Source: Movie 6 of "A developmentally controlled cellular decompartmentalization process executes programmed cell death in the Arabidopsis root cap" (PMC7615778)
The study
The authors film living Arabidopsis thaliana roots to follow what happens to compartments inside lateral root cap (LRC) cells during developmental cell death, and test whether this depends on SOMBRERO (SMB), a transcription factor controlling root cap maturation and cell death.

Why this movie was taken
It shows the smb-3 mutant, for comparison with a wild-type movie. A root tip of a 5-day-old smb-3 seedling expresses a nuclear-localised fluorescent protein from the SMB promoter (NLS-GFP in the movie legend, NLS-YFP in the main text), shown in a green-blue-white scale that appears to reflect intensity. Propidium iodide (PI, magenta) is a dye that does not cross intact plasma membranes; its entry into a cell reports membrane permeabilisation. The arrowhead marks the nucleus of the LRC cell to follow. Single panel, confocal maximal Z-projection, registered to compensate for root growth. Printed clock 00:00:00 to 01:27:00 (h:min:s); 30 frames, so about 3 min apart. No scale given.

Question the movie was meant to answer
In an smb-3 LRC cell, how do the nuclear signal and the PI signal change over time, how quickly, and how are the two timed relative to each other?

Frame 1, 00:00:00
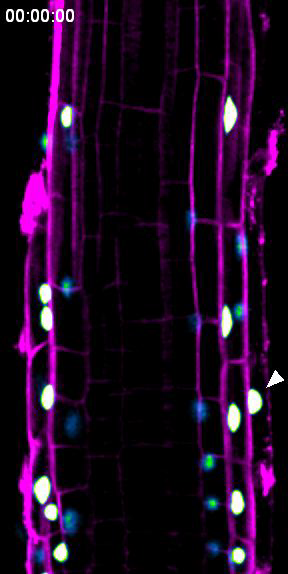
The tissue is the flank of a root near its tip, where lateral root cap (LRC) cells sheathe the epidermis. In wild-type roots, SMB drives LRC maturation and switches on the death programme as these cells reach the end of the meristem; they die on schedule and nucleases and other hydrolases then clear their contents. In smb mutants, LRC cells are known to survive into the elongation zone, die late, and leave poorly cleared corpses on the root. This recording asks how one such cell dies without SMB: whether nuclear reporter loss, which could reflect leakage from the nucleus or protein breakdown, precedes, accompanies or follows PI entry.

At the start, the marked LRC cell appears alive. Its reporter is compact and strong in the nucleus, implying an intact nuclear compartment, and PI does not label its interior, so the plasma membrane still excludes the dye. The nuclear signal is near saturation, so a small early decline could be missed. PI outlines the walls of neighbouring cells, many with confined nuclear reporter. Dense PI-stained material on the root surface is probably remnants of earlier dead LRC cells, consistent with incomplete clearance. Weaker nuclei deeper in the tissue may have lower promoter activity or lie partly outside the imaged depth.

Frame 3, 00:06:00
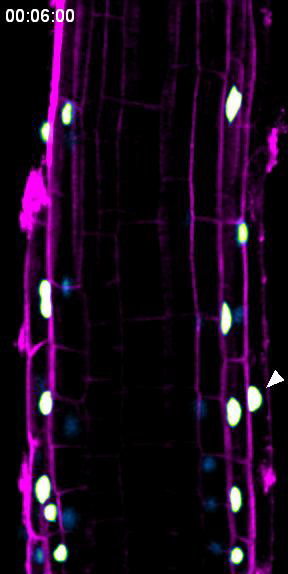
The marked LRC cell remains alive over these six minutes: its nucleus keeps a compact, strong reporter signal and PI still does not fill the cell, so neither nuclear reporter loss nor plasma membrane permeabilisation is evident. Saturation could still hide a modest loss of reporter.

Elsewhere, a nucleus on the same flank, shootward of the marked cell, and another on the opposite flank brighten steadily, while several weaker nuclei deeper in the tissue dim. New SMB promoter activity is an unlikely cause, because transcription, translation and fluorophore maturation usually need longer than this. The opposite changes probably reflect a small shift of the root relative to the imaged volume, perhaps with nuclear movement inside cells. This supports the earlier suspicion that weak nuclei lie partly outside the imaged depth, and means dimming alone should not be read as death. Two nuclei on the opposite flank also draw together until their signals overlap, most simply through nuclear movement; the projection cannot show whether they touch.

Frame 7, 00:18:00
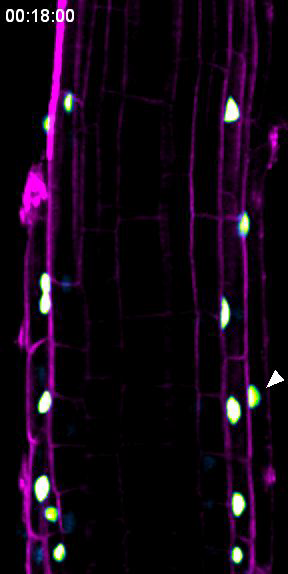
The marked LRC cell may be starting to lose nuclear reporter while its plasma membrane still excludes PI. Its nucleus stays near saturation until about 12 min, weakens slightly by 15 min and is clearly dimmer at 18 min, yet PI does not fill the cell. The remaining reporter is still compact, with no visible cytoplasmic haze, so the nuclear envelope has not obviously failed wholesale. Slow leakage diluted into the cell, or reporter breakdown or quenching by a falling pH, could each produce this decline.

The loss cannot yet be assigned to death. Several other nuclei dim over the same minutes, including the shootward one that had brightened earlier, and PI staining of walls and surface remnants also weakens, suggesting focal drift or bleaching. The adjacent nucleus inward of the marked cell stays saturated, but saturation could hide a similar loss there. The large shootward nucleus changes from spindle to teardrop shape while keeping its reporter, probably through cytoskeletal pulling in a living cell.

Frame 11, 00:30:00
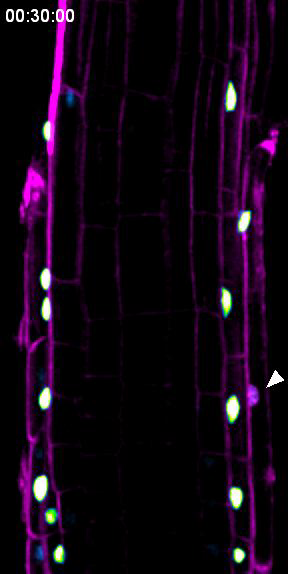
The marked LRC cell is now dying, and it loses most of its nuclear reporter before PI entry becomes detectable. The reporter falls steeply from 18 to 24 min, leaving a faint but still compact nucleus. PI first appears at about 24 min at the shootward end of this very long cell, as a wedge under its end wall, then tints the nucleus at 27 min and labels it clearly by 30 min. By then it also stains cytoplasm along the shootward half and a cup at the rootward end. The plasma membrane therefore became permeable between about 21 and 27 min, roughly 3 to 9 min after the steep loss began. Because PI brightens on binding nucleic acids, the compact stained body suggests that these remain in the nucleus.

The stained caps at both ends have rounded inner edges around an unstained interior, which is probably the large vacuole, still intact and excluding the dye.

The earlier doubt about the 18-min dimming is now settled: the shootward nucleus regains signal at 30 min as the focus shifts, whereas the marked one does not recover. No cytoplasmic haze appears, so slow diluted leakage, acid quenching and proteolysis all remain possible.

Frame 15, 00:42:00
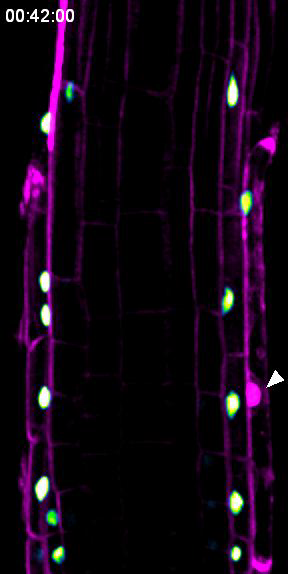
The marked LRC cell has completed the loss of its plasma membrane barrier: PI labels the nucleus strongly by 33 min and stays near saturation to 42 min. A little reporter outlasts this step. It remains as a faint, compact nuclear signal that fades gradually to a trace by about 42 min, so the loss has a fast phase followed by a slow tail, and part of the protein is probably retained in the nucleus after the membrane has become permeable. The PI-bound body stays compact and in place against the inner wall, so nuclear nucleic acid has not been cleared in the roughly 15 min since it began to stain. This fits the persistent corpses known in smb mutants (PMC11556792), although saturation would hide partial DNA loss.

PI-stained material along the outer flank becomes patchy. It took up dye within a few minutes of the nucleus and runs between the two stained end caps, so it is most likely this cell's own cytoplasm, lying around a vacuole that still appears unstained.

The shootward nucleus tilts outward, moves shootward and falls below saturation. It still excludes PI, and a neighbouring nucleus dims too, so movement or focus is likelier than a second death.

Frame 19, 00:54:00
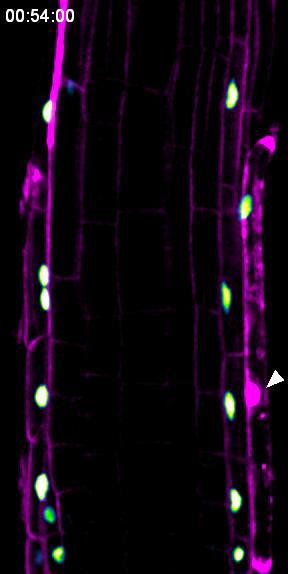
The marked LRC cell is now a corpse whose nucleus persists while its cytoplasm breaks up. Its PI-stained nucleus remains compact, near saturation and in place against the inner wall at 54 min, about 27 min after it began to stain, and the last trace of reporter has gone. Nuclear nucleic acid has therefore not been cleared in bulk, although saturation still hides partial loss.

Shootward of this nucleus, the stained cytoplasm gradually becomes brighter and more granular, probably as it condenses and exposes RNA to the dye. Small PI-positive bodies appear rootward of the nucleus and shift from frame to frame within an otherwise unstained space. They are probably loose cytoplasmic fragments beside or inside a vacuole that still excludes the dye. The cell keeps its full width, so this remaining compartment may be what holds the dead cell open.

The other strongly labelled outer nuclei keep their reporter and exclude PI, so death has not visibly spread. Two on the opposite flank draw together by 48 min and stay close, consistent with nuclear movement in living cells.

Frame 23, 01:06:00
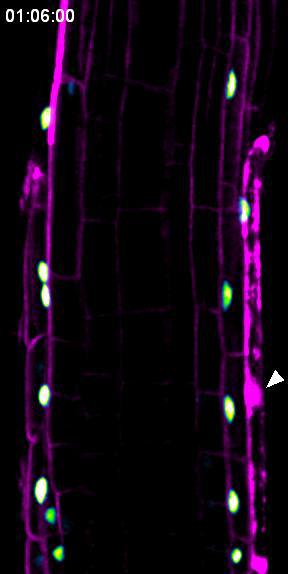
The marked LRC corpse collapses abruptly along its whole length, roughly 35 min after dye entry began. It holds its width until 60 min. Then, within a single 3-min interval, its outer side draws toward the root, narrowing the rootward part by about a third and the shootward part by less, while PI-stained contents brighten at the same moment. It hardly changes between 63 and 66 min. Neighbouring walls neither move nor brighten, which argues against a focus shift.

A leaky plasma membrane alone does not explain so long a delay followed by so sudden a step. The large unstained compartment may have held the cell open until it ruptured or emptied, so this is probably vacuolar collapse, though nothing here labels the tonoplast. A wall that gave way past a mechanical threshold is the alternative. Compaction of the cytoplasm could by itself brighten PI, and newly exposed RNA may contribute.

The nucleus loses its rounded outline and blends into stained material along the inner wall, but remains strongly PI-positive, so bulk nucleic acid still persists. The shootward nucleus keeps its reporter; its apparent brightening probably reflects overlap with PI in the projection, not dye entry.

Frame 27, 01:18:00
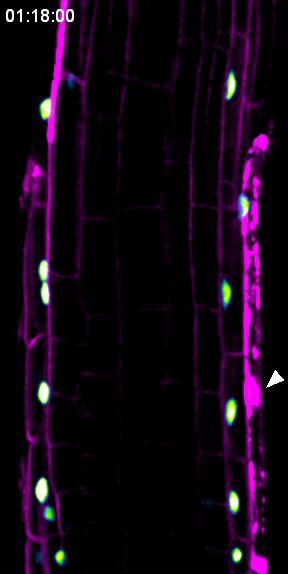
The marked LRC corpse has reached a plateau: its collapse was one brief step between 60 and 63 min, and the cell hardly changes afterwards. Its outer side draws in very little further and the PI-stained remains stay patchy along the root surface, so the turgor-less cell has probably compacted about as far as its wall and residual contents allow.

The nucleus remains a strongly PI-positive swelling against the inner wall, with no reporter returning. Nucleic acid therefore persists about 50 min after the nucleus began to stain, far longer than the cell took to lose most of its reporter and admit dye. This is compatible with slow corpse clearance without SMB but does not show it: saturation hides partial DNA loss, and the matching wild-type movie ends with its dead cell still full of PI about half an hour after dye entry, so it cannot size the delay.

Neighbouring nuclei keep their reporter and exclude PI, so death remains confined to this cell. On the opposite flank, the most shootward surface nucleus creeps farther shootward, mostly by nuclear movement in a living cell, since the surrounding tissue elongates much less over these minutes.

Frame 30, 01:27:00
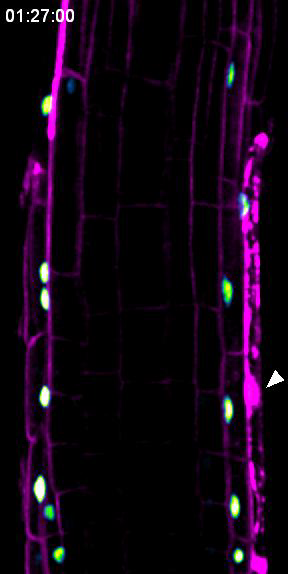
The marked LRC corpse stays in its plateau to the end. Its nucleus is still a compact, strongly PI-positive body against the inner wall, about 60 min after it began to stain, with patchy remains along the cell and no returning reporter. Nuclear nucleic acid therefore outlasts both the membrane barrier and the collapse, which fits weak corpse clearance without SMB, although saturation hides partial DNA loss.

In this cell, steep reporter loss (18 to 24 min) precedes or just overlaps the first PI at the cell's shootward end (about 24 min) and precedes PI in the nucleus (about 27 min, strong by 33 min), while a faint reporter tail lasts to about 42 min. Nuclear change thus comes first, but whether the reporter leaked, was degraded or was quenched stays unresolved.

Other nuclei exclude PI. The two close ones on the opposite flank move slightly apart, as expected of mobile nuclei in living cells. The most shootward nucleus on the marked flank narrows, dims and shifts shootward, probably by moving or turning out of the imaged depth, though early reporter loss cannot be excluded.

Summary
Lateral root cap (LRC) cells sheathe the root tip and normally die and are cleared under SMB control. This movie follows one smb-3 LRC cell through death. Until about 15 min its nucleus holds strong reporter and its plasma membrane excludes PI. The reporter is visibly weaker by 18 min, falls steeply to 24 min, then fades as a faint nuclear tail to about 42 min. PI first enters at the cell's shootward end at about 24 min, tints the nucleus at 27 min and labels it strongly by 33 min, so the membrane barrier fails after the nucleus has begun to change. PI stains nucleus and cytoplasm but leaves a large interior unstained, probably the vacuole. The cell keeps its width until 60 min, then collapses within 3 min along its whole length. Its nucleus stays PI-positive to 87 min, about 60 min after it began to stain. That fits the weak corpse clearance known in smb mutants (PMC11556792). Neighbouring outer nuclei exclude PI, so no spread of death is visible.

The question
The movie answers the question clearly for order and approximately for speed, in one cell. Reporter is strong at 0 min, reduced at 18 min, faint by 24 min and a trace by about 42 min. PI appears at about 24 min at one end of the cell and 27 min in the nucleus, nears saturation by 33 min and remains strong to 87 min. Steep reporter loss therefore precedes nuclear PI by roughly 3 to 9 min given the 3-min sampling, and its tail overlaps PI entry. Early saturation could hide when the decline began. In the matching wild-type movie the marked cell loses its compact nuclear signal within one 3-min interval, between 9 and 12 min, with reporter haze appearing in the cell, and PI follows from about 15 min. The order is thus the same, but loss is more gradual in smb-3 and gives no visible haze. One cell per genotype cannot establish how general this is, and the movie cannot say whether reporter leaked, was degraded or was quenched.

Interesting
1. Corpse collapse is a separate, late step. It comes about 35 min after dye entry and takes no more than 3 min. In the wild-type movie, reporter and PI spread through the whole cell interior within about 6 min of nuclear loss, as expected of vacuolar collapse; here the unstained interior lasts until 60 min. Late tonoplast rupture is the likeliest cause, and a wall that yields at a mechanical threshold is the alternative. I am confident of the delay, not the cause. A tonoplast or vacuole-lumen marker with PI would separate these.

2. The dead nucleus stays against the inner wall while the cytoplasm turns granular. Nucleic acid probably resists degradation without SMB-dependent nucleases. I am confident that it persists, but saturation hides partial loss, and the wild-type movie ends too early to compare clearance. Unsaturated PI imaging with TUNEL, in wild type, smb-3 and smb-3 with restored nuclease expression, would test this.

3. Two neighbouring nuclei on the opposite flank repeatedly draw together and separate (close at 18 min, apart at 42 min, close again at 66 min). They may lie in adjacent cells and move along the cytoskeleton. I am moderately sure, since projection obscures depth. Three-dimensional imaging with a membrane marker and actin inhibition would test it.

